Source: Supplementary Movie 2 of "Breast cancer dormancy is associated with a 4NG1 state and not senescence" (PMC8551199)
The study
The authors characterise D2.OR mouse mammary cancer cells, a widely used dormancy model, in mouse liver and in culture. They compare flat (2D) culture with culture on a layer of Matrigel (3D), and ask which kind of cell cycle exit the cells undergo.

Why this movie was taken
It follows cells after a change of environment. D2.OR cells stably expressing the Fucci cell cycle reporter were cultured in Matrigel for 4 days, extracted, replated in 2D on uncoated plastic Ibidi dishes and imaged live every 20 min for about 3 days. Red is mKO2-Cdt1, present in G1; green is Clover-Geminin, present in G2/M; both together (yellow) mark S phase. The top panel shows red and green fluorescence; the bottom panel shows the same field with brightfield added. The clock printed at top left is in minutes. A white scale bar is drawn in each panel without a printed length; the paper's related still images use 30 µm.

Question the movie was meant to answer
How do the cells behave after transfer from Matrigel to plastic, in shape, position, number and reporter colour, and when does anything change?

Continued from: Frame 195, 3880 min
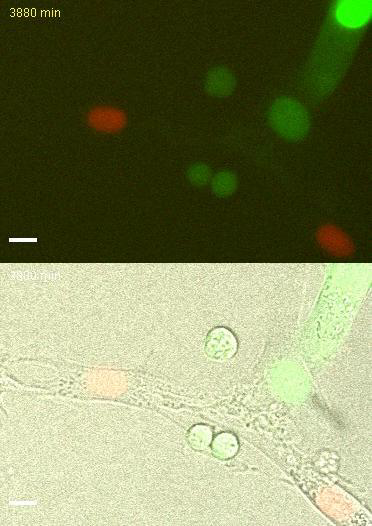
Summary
D2.OR cells balance cell-cell cohesion against integrin-based grip on plastic, while Fucci reports proteolysis: Cdt1 is destroyed as replication begins, and Geminin is destroyed by APC/C from late mitosis through G1. At 0 min four round cells cohere, two clearly Cdt1-positive, while a Geminin-positive cell sits at the field's edge. The cluster folds and drifts, probably passively. One cell shows Geminin from about 360-420 min. Between 820 and 960 the cluster's summed Cdt1 falls by about 90%, which defocus does not explain, so the Cdt1-positive cells probably enter S phase nearly together. Total Geminin then climbs until about 1740, and two Geminin nuclei are distinct by 2060. Cdt1 returns in Geminin-free nuclei from about 2080. A lamella-like margin forms at 2180-2220, and from 2660-2800 the cells separate, spread and crawl, in both G1-like and S/G2-like states. One spread cell loses Cdt1 and gains Geminin at 2580-2660. Another rounds up at 3060, loses Geminin by 3100 and becomes two bodies by 3160; these gain Cdt1 and become spindles. At 3600-3620 one Geminin-positive cell breaks up. By 3880 the surviving cells in view are mostly elongated or flat with mixed reporters.

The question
Shape and position are clear: the cells stay round and cohesive for about 36 h (0 to 2160 min), begin spreading near 2200 and crawl from about 2700, ending elongated at 3880. Reporter colour changes earlier, from Cdt1 to Geminin by 960, followed by mixed states from about 2080. Number is only partly clear: one division (3060-3160) adds a cell, but about six cells are already distinguishable at 2660, and hidden cells, arrivals, departures and one death confound counting. Some cells therefore re-enter and at least one completes the cycle, which favours reversible arrest over senescence for those cells. Arrest before transfer was not shown for each cell, the dividing cell's earlier history is not followed, and the edge cell was Geminin-positive at 0 min.

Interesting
First, Cdt1 is lost about 20 h before visible spreading, and the first Geminin appears nearly 30 h before. Loss of Matrigel signals, rather than spreading itself, may release G1. In other cell lines, already cycling cells enter S phase without spreading if MAPK activity is kept up [PMC3535415]; whether that holds for cells leaving dormancy is open. I am fairly sure of the order, though no unrelated Cdt1-positive cell was in view as a control. Test: track single cells with EdU, keeping some on non-adhesive dishes, blocking β1-integrin or inhibiting MEK.

Second, Geminin persists for more than a day in cells not seen to divide, and Cdt1 returns in the cluster without a clear fall in total Geminin. The first could be G2 delay, DNA damage, or arrest with 4N or higher DNA content. The second could be an unseen division, a return to G1 without mitosis, or arriving cells. I am fairly sure of both observations, but not of the causes or of single-cell continuity. Test: z-stacked lineage tracking, DNA content, γH2AX and p21 staining, or release with a Chk1 or Wee1 inhibitor.

Third, fates diverge: one cell fragments with Geminin (3600-3620), while two daughters become motile spindles. Re-entry may carry a risk of death, but this is one example of each. Test: a caspase reporter with Fucci and lineage tracking in a wider, z-stacked field.

